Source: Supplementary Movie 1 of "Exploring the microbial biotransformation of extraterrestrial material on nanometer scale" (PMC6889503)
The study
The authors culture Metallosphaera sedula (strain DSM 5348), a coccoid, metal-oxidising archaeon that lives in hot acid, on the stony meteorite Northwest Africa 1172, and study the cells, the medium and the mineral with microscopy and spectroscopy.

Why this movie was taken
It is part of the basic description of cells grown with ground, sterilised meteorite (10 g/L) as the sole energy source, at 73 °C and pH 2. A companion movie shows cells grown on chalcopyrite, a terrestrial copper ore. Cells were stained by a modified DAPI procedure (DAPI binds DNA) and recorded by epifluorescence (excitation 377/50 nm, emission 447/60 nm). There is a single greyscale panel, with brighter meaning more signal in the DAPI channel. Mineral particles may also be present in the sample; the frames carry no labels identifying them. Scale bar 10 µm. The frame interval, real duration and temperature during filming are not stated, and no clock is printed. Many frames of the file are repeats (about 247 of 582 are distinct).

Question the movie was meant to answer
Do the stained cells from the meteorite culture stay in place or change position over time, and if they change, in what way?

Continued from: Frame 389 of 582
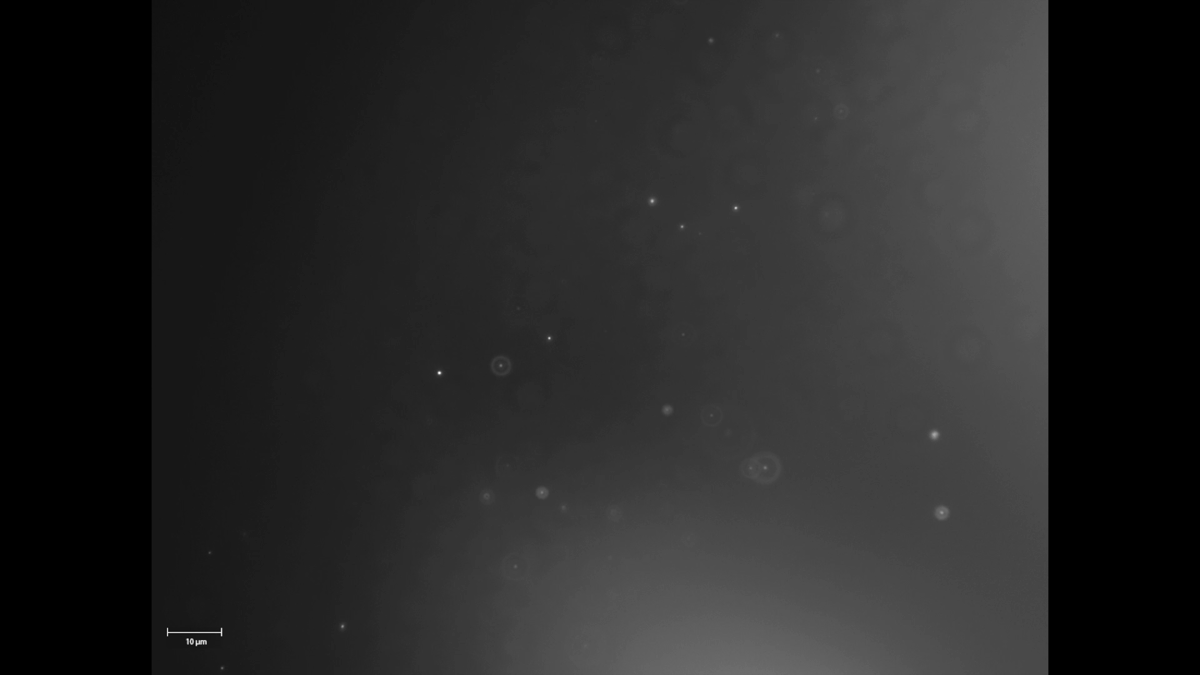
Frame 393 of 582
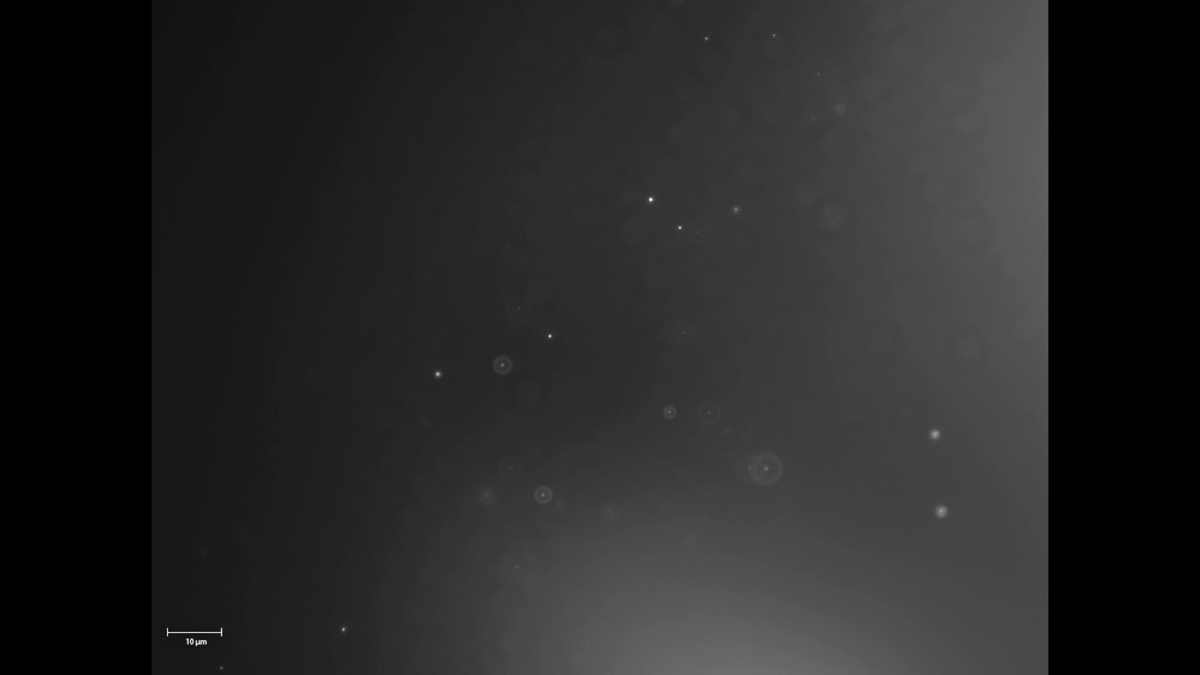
The cocci, or cell-sized specks, are still diffusing, and over two steps any slow leftward drift is too small, about 0.1 µm or less, to stand out from the jitter. Most move only about 0.2–0.9 µm, in mixed directions, and the one faint speck near the lower left that goes further, about 1.3 µm, fades as it leaves focus. Steps this short and unaligned give no sign of swimming.

Depth again looks individual. In the loose trio above centre, one spot sharpens early and stays sharp, a neighbour about 7 µm away blurs and then sharpens, and the third only blurs. A focus wobble alone would give all three the same timing. Two bodies nearer the lower glow do open from blurs into rings together, but a coincidence between two bodies out of many is expected if each moves vertically on its own.

The suspected doublet widens slightly, to about 3 µm, which further favours separate bodies. Its smaller member fades as its ring spreads, so it has probably moved away from the plane of focus.

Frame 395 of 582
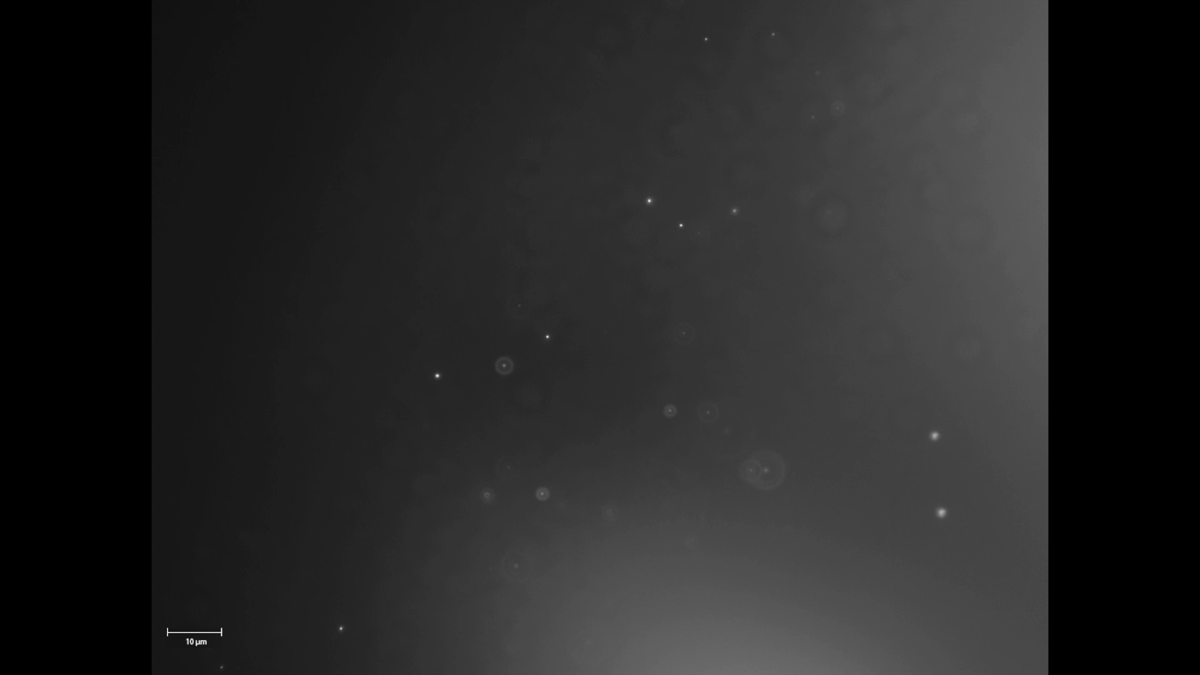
The cocci, or cell-sized specks, continue to diffuse, and this single brief step adds no sign of swimming. Most shift about 0.1–0.5 µm in mixed directions. The two bright bodies at the right and the suspected doublet all edge about 0.3 µm toward the lower edge, but others move upward or sideways. The field average is under 0.1 µm, to the left, which one step is too short to separate from chance in any single body.

The doublet is the most informative change. Its larger ring widens from about 6 to 7 µm as the smaller member regains a clear, tighter ring, confirming that it had only left focus. The centres stay nearly 3 µm apart, still too far for touching cocci, and their opposite focus changes suit two bodies diffusing independently in depth, although a focus shift with one on each side of focus could look the same.

Elsewhere, a ringed body left of the lower glow tightens while others barely change, again favouring individual vertical movement.

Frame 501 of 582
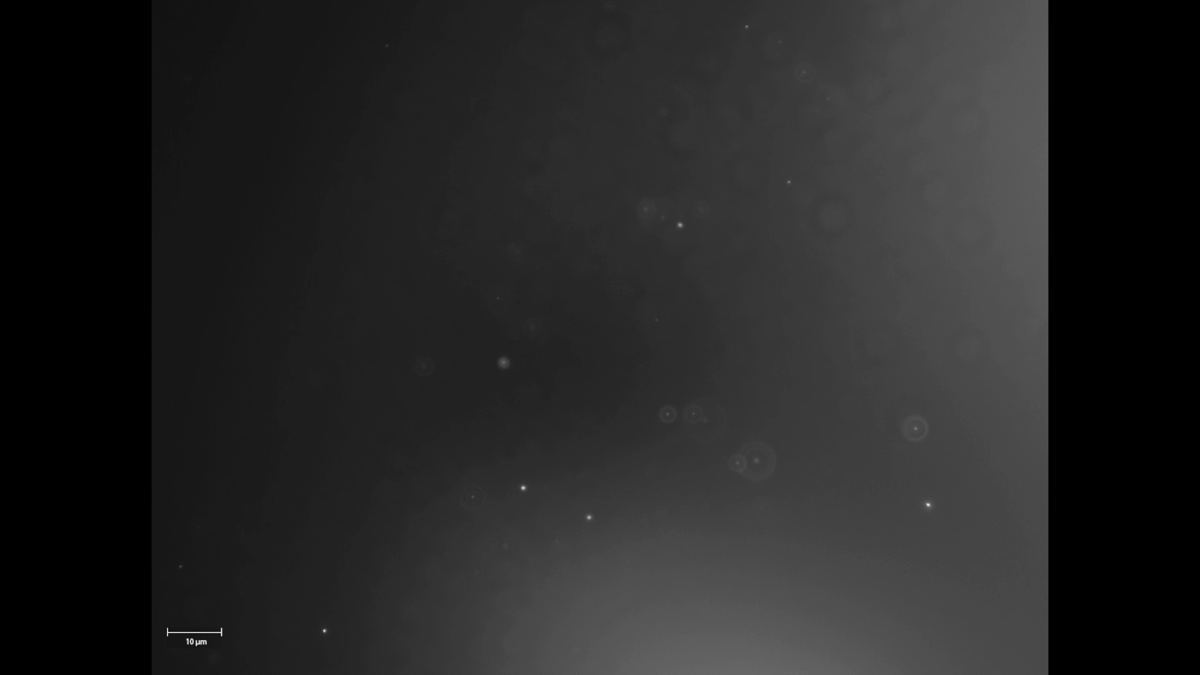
The suspended cocci, or cell-sized specks, are mixed by diffusion while slow flow or stage drift carries the group about 2.5–3 µm leftward, at the same rate per image as before. Late in the interval the drift also gains an upward part, and the bodies end on average about 1 µm nearer the upper edge.

Individual travel varies from about 0.5 to 6.5 µm. The ringed body left of centre and another centrally placed shift under 1 µm, but this spread is no greater than Brownian steps should build over some 45 images, so neither need be held back by slower liquid or by a surface. The ringed body is not stuck, since it gathers to a point and blurs again while a spot beside the lower glow sharpens.

The suspected doublet's spacing wanders between about 2.5 and 3.6 µm and ends near 3.5 µm, without settling at any fixed length. The right-hand pair also keeps its 14 µm spacing to within a micrometre, so persistent closeness is weak evidence for a tether. No swimming or division is evident.

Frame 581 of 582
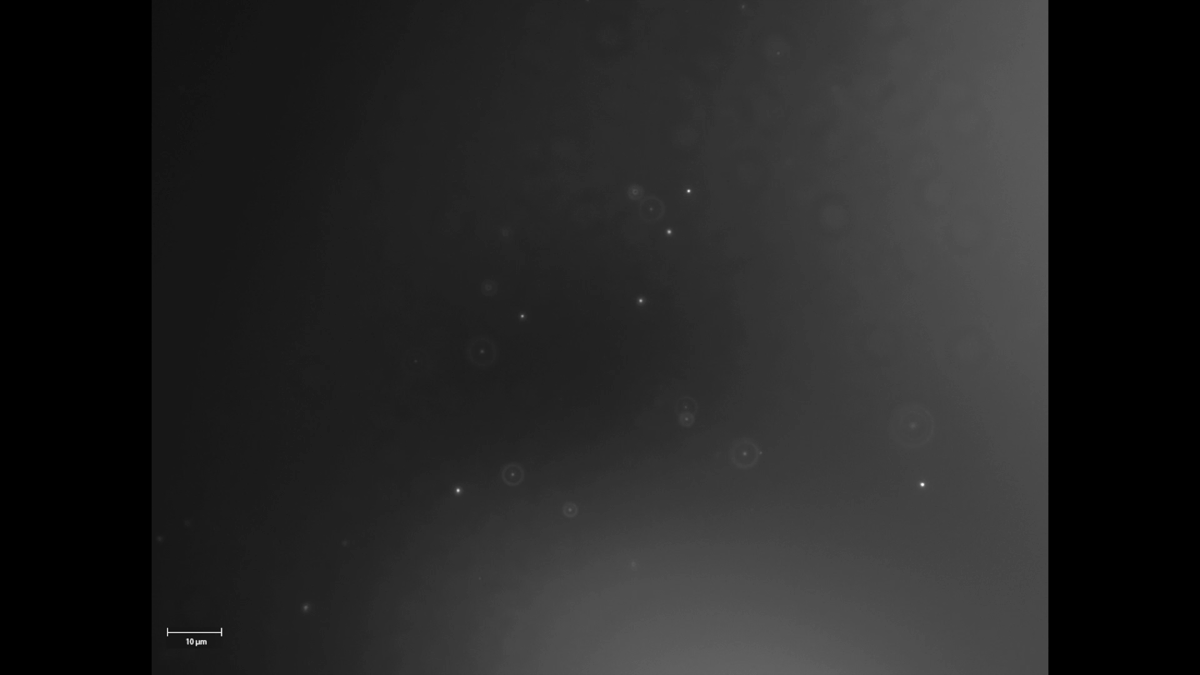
The suspended cocci, or cell-sized specks, end the movie still scattered by diffusion within a slow, changeable drift. Most have moved about 1.5–4.5 µm, on average nearly 2 µm leftward and 2 µm toward the upper edge, opposite to the vertical direction of the earlier runs. A shared reversal suits shifting liquid or stage drift better than swimming. The right-hand ringed body moves under 1 µm while its bright partner rises nearly 4 µm, closing their spacing from 14 to 11 µm, a difference Brownian motion can supply. In the last images most bodies only jitter visibly.

Depth also changes individually. Beside the lower glow, two sharp bodies have opened into rings while a faint ringed neighbour has become a bright point.

The suspected doublet comes apart. Its centres separate from about 3.5 to 5.5 µm by frame 564, and the smaller member then fades out of focus. A speck that reaches the other side of the larger ring at the end is a different body, arriving from the right. Separation this free argues that the two were never attached and had only overlapped in the line of sight.

Stained bodies therefore change position, apparently passively. No sustained swimming, attachment or division is seen, which does not show whether the cells are alive.

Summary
*Metallosphaera sedula* lives by passing electrons from reduced metals to oxygen through membrane oxidases, as known from other work. On ground meteorite it could do this on grains or use dissolved ions. DAPI binds DNA, so each coccus should appear as a micrometre-wide spot, though mineral grains of similar size and shape are known to confuse counts in such cultures (PMC5640722).

The bodies were suspended and sparse, and two motions ran together throughout. Each body jittered independently, sideways and in depth. All shared a drift that was present from the start and carried them about 18 µm toward the lower edge by frame 300. A brief common push of nearly 2 µm to the right interrupted it near frames 204–223. From about frame 285 the drift turned leftward and kept a nearly constant rate to the end, adding about 9 µm; an upward part joined after about frame 480. Water molecules and moving liquid, or a moving stage, explain this without cell effort. The lower glow lost more than half its light, fastest early, without travelling with the bodies, while the right glow lost little; local bleaching fits best. No real times can be given.

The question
The stained bodies do not stay in place. Once the shared drift is subtracted, mean squared displacement grows in proportion to elapsed images over 1 to 32 images, as diffusion predicts, and successive displacements of a body show no tendency to keep the same heading. Had one body in ten swum at 0.3 µm per image for runs of about 20 images, the same test would have shown it. The scatter between bodies is about what this diffusion gives, so slower layers of liquid are not needed, and flow and stage drift cannot be told apart. A few faint rings never move, but they are probably dust in the optics.

The chalcopyrite movie shows the same behaviour, a shared drift, there toward the upper right, plus diffusion, so nothing in the motion is particular to meteorite. Earlier work describes *M. sedula* wiggling while attached to ore, with pilus-like structures (PMC6614383). Here no body is seen attached to a grain, so that behaviour is not tested. The species also carries archaellum genes (PMC12529230). Brief or weak swimming cannot be excluded, and with the filming temperature unknown, its absence here says little about cells at 73 °C.

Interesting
The jitter could date the movie. By calculation, a 1 µm sphere in room-temperature water would need about 0.05 s between distinct images to move as the bright bodies do, or about 0.02 s at 73 °C. This assumes size and medium, so it is a consistency check. Recorded frame times and temperature, with killed cells as a control, would turn it into a test for active motion.

Dimmer bodies diffuse about 1.4 times faster than the brightest ones. They could be mineral dust, shed vesicles (*M. sedula* has shown budding vesicles on scheelite, PMC6614383) or smaller cells, since cultures given yeast extract and soluble iron split into 0.6 and 1.35 µm cocci (PMC12101473). The difference is moderately certain; its cause is a guess, because defocus also dims a cell and blurs its position. DNase treatment, size filtration and electron microscopy would help.

Two bodies overlap near frame 299, about 0.7 µm apart, and separate to 3.5 µm by frame 501 and 5.5 µm by frame 564. Two independent bodies diffusing like the rest would part by about 5 µm over that time. A pair dividing or held by a short tether is therefore unlikely, and the pairing was probably an overlap at different depths. Three-dimensional tracking could confirm it.

